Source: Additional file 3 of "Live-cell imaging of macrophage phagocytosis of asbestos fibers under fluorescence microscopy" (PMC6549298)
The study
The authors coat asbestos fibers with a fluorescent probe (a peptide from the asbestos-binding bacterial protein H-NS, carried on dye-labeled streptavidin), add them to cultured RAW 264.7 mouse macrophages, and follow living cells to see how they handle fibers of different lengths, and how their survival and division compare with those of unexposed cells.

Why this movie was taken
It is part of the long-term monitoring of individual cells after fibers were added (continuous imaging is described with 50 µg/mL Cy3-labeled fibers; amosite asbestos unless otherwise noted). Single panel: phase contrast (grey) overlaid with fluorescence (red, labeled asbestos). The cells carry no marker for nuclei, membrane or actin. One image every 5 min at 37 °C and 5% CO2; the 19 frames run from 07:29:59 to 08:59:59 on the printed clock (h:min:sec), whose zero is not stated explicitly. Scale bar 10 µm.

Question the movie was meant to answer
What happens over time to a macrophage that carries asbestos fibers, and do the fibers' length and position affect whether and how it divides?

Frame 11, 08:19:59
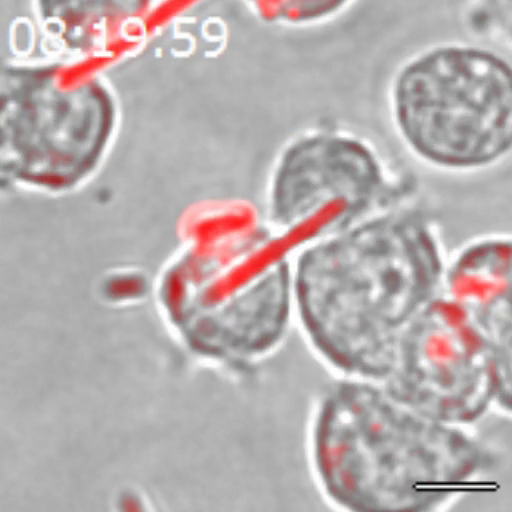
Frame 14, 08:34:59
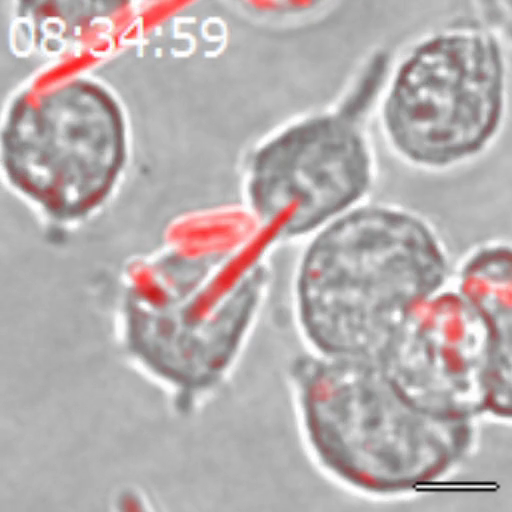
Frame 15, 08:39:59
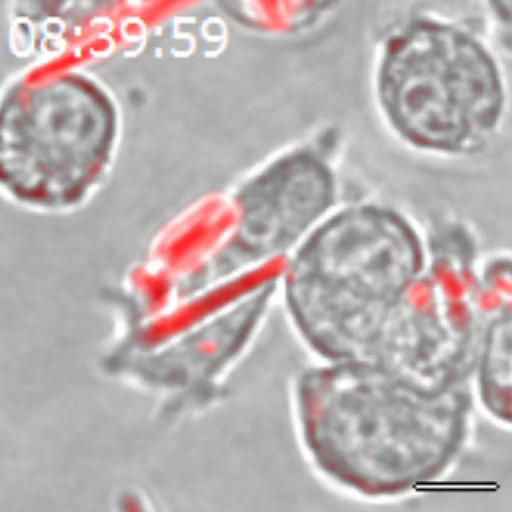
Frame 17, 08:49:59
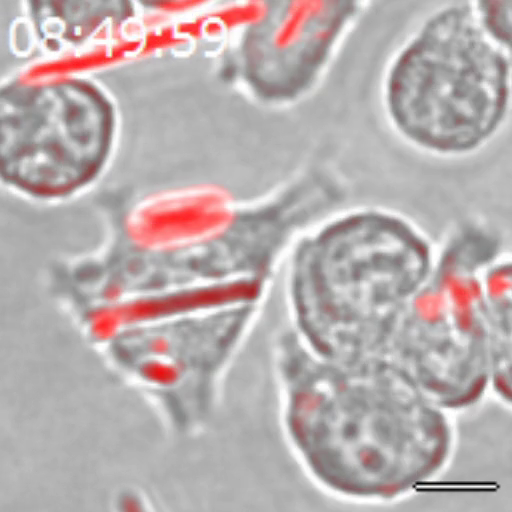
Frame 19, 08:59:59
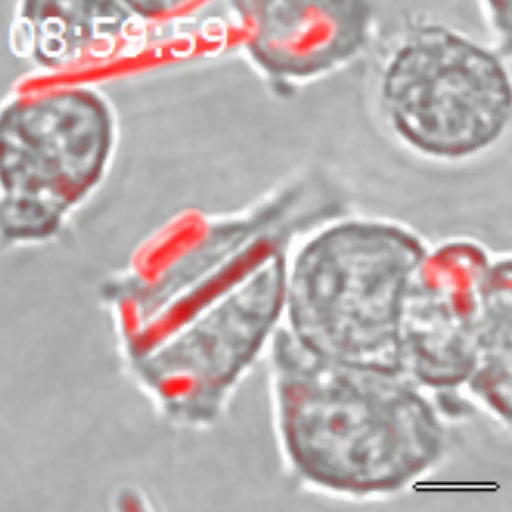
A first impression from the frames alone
The sisters come back together when the rod leaves one of them, as if a strut had slipped under tension. Seen: the daughters separate until their centers are about 22 µm apart (08:34:59), slightly more than the rod's ~20 µm length, and the rod tip has retreated to the near side of the smaller daughter. In the next 5 min the rod slides about 6 µm into the larger daughter. The smaller daughter drops its outward process and slides back along the rod, and by 08:49:59 the two form one broad body. Established: fibers bridging daughters have been linked to failed abscission. Inference: the order here is not simply a rod jammed in both cells pulling them together. The rod may have acted as a compression strut holding the sisters apart against an elastic cytoplasmic bridge, with collapse when the tip slipped out. Failure would then be two-step: rod-delayed abscission, then recoil. One cell, 5-min sampling and no membrane marker mean the order of slip and recoil is unresolved.

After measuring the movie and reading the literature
Sister cells re-merge as shared asbestos rod withdraws
In one dividing macrophage, two daughters sharing a 20 µm asbestos rod began to merge again in the same five minutes that the rod left one of them, but the rod's ends never pressed on the cells' far sides, so the movie does not support the idea that it was a strut holding them apart.

The limits come first. This is one division in one movie, with no membrane, midbody or actin marker and 5 min between frames, so no test of mechanism is possible. One test I could run, whether the neck widened before the rod left, was not passed.

A macrophage carrying a 20 µm asbestos rod divides with the rod running through the neck between its daughters. At 08:34:59 their centers are 20.2 µm apart and the rod's tip is in the near part of the smaller one. Five minutes later the rod's tail has shifted 6.4 µm away from the larger daughter's center, the smaller daughter has moved about 4 µm inward and holds none of the rod, and the neck is wide. Soon there is one broad body. So the first reader's main events are there.

The strut reading is not supported. A rod pushing with its ends must meet something there, yet in 6 of 6 frames 3-12 µm of cell lay beyond each end, most at the greatest separation. Separation was not fixed by the rod: 19.6 µm at 08:09:59, 16.5 ten minutes later with 9 µm of rod in the smaller cell, then 20.2. After exit it was 16.4, no closer than before. Rod length in the smaller cell began to fall while the sisters moved apart, although tilt or defocus accounts for part of that. Load carried along the rod's sides remains possible: the paper's Fig. 3c shows actin along a fiber spanning two cells.

The simplest account is the known one: the rod accompanies a neck that is never seen closed, and the neck then opens. I read the neck by hand as widening from 2.3 to 5.2 µm before exit, but an automatic measure did not reproduce this and failed its own check, so I do not claim it. Both measures show widening at 08:39:59. That the bridge stayed open, and that the rod caused the failure, are inferences; a cut followed by fusion is not excluded.

The paper prints this cell in Fig. 8a and says the fiber retarded separation and the daughters fused. It counts 4 failures in 9 long-fiber divisions; binucleated cells rise at 24 h. Long nanotubes give the same gradual loss of constriction, chrysotile prolonged bridges that regress. Bridge tension and retraction are established without fibers.

What is left is small: in this one division, merger and the rod's exit from one sister share a 5 min step. The other movie has no comparable division in the frames sampled.

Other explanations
1. Compression strut plus elastic recoil (the reader's view). For: rod exit and approach share one interval; maximum distance is near the rod length; recoil of bridges under tension is established without fibers. Against, in this 1 division: 3-12 µm of free cell beyond both rod ends in 6 of 6 frames (9-14), most at the greatest separation; center distance changed by 3-4 µm with the rod in both cells; after exit it was 16.4 µm, no shorter than 16.5 with the rod in place. Not excluded: load carried along the rod's sides, since Fig. 3c shows actin along a long fiber spanning two cells, or by a nucleus. About 8%.
2. Rod as an actin tether binding both cells (the paper's suggestion). For: asbestos binds actin and Fig. 3c. Against: the rod left B without visible damage. About 14%.
3. Bridge cut, then true re-fusion. The paper says 'fused', and post-scission fusion is described for chrysotile. No gap is seen, but a cut is not excluded without a membrane marker. About 11%.
4. Apparent slip from tilt or defocus only. Explains up to about 2 µm in frames 12-14, not the 6.4 µm tail shift or the loss of rod from B. About 2%.

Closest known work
Nearest: PMC6549298 (opened; source): same cell and outcome, fiber said to retard separation; rod movement not measured.
PMC4910772 (opened), nearest independent: about 20 µm carbon nanotubes bridge daughters, constriction is 'gradually abrogated' and the border disappears. Same: long rigid fiber, merger. Differs: MDA-435 cells; no rod exit in the passages read.
PMC4891019 (opened in part): chrysotile in the bridge, daughters approach and fuse after hours, sometimes after the bridge seemed resolved. Differs: epithelial cells; mislocalized cytokinetic proteins.
PMC5355243 (opened in part): prolonged bridge stage before regression (HBEC about 165 min). Differs: chrysotile.
PMC9730121 (opened in part): review; bridges bear pulling force, retract when laser-cut, high tension inhibits abscission. Differs: no fiber.
Jensen 1996 (not opened; cited): long crocidolite sterically blocks cytokinesis.
Left as new: only that, in 1 division, merger and the rod's exit from one sister fall in the same 5 min step.

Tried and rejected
Watershed separation of the daughters failed because the dark rod merges them; a contour-based neck measure crashed. Hand outlines replaced both, checked on rod-straightened images and by random displacement of outline points. Automatic neck path: gave near-zero widths although a rod of about 2 µm must be crossed, so unreliable; where it gave a plausible width at threshold 190 (frames 9, 11, 13, 14: 2.8, 2.2, 2.2, 2.3 µm) it showed no widening. The claim that the neck re-opened before the rod left was therefore dropped. Rod masks merge with other fibers in frames 5-6 and 17-18. Every step shows a mean pixel change of about 18-24, so no repeated frames. Whole-field drift was not quantified; conclusions use relative positions in the pair.

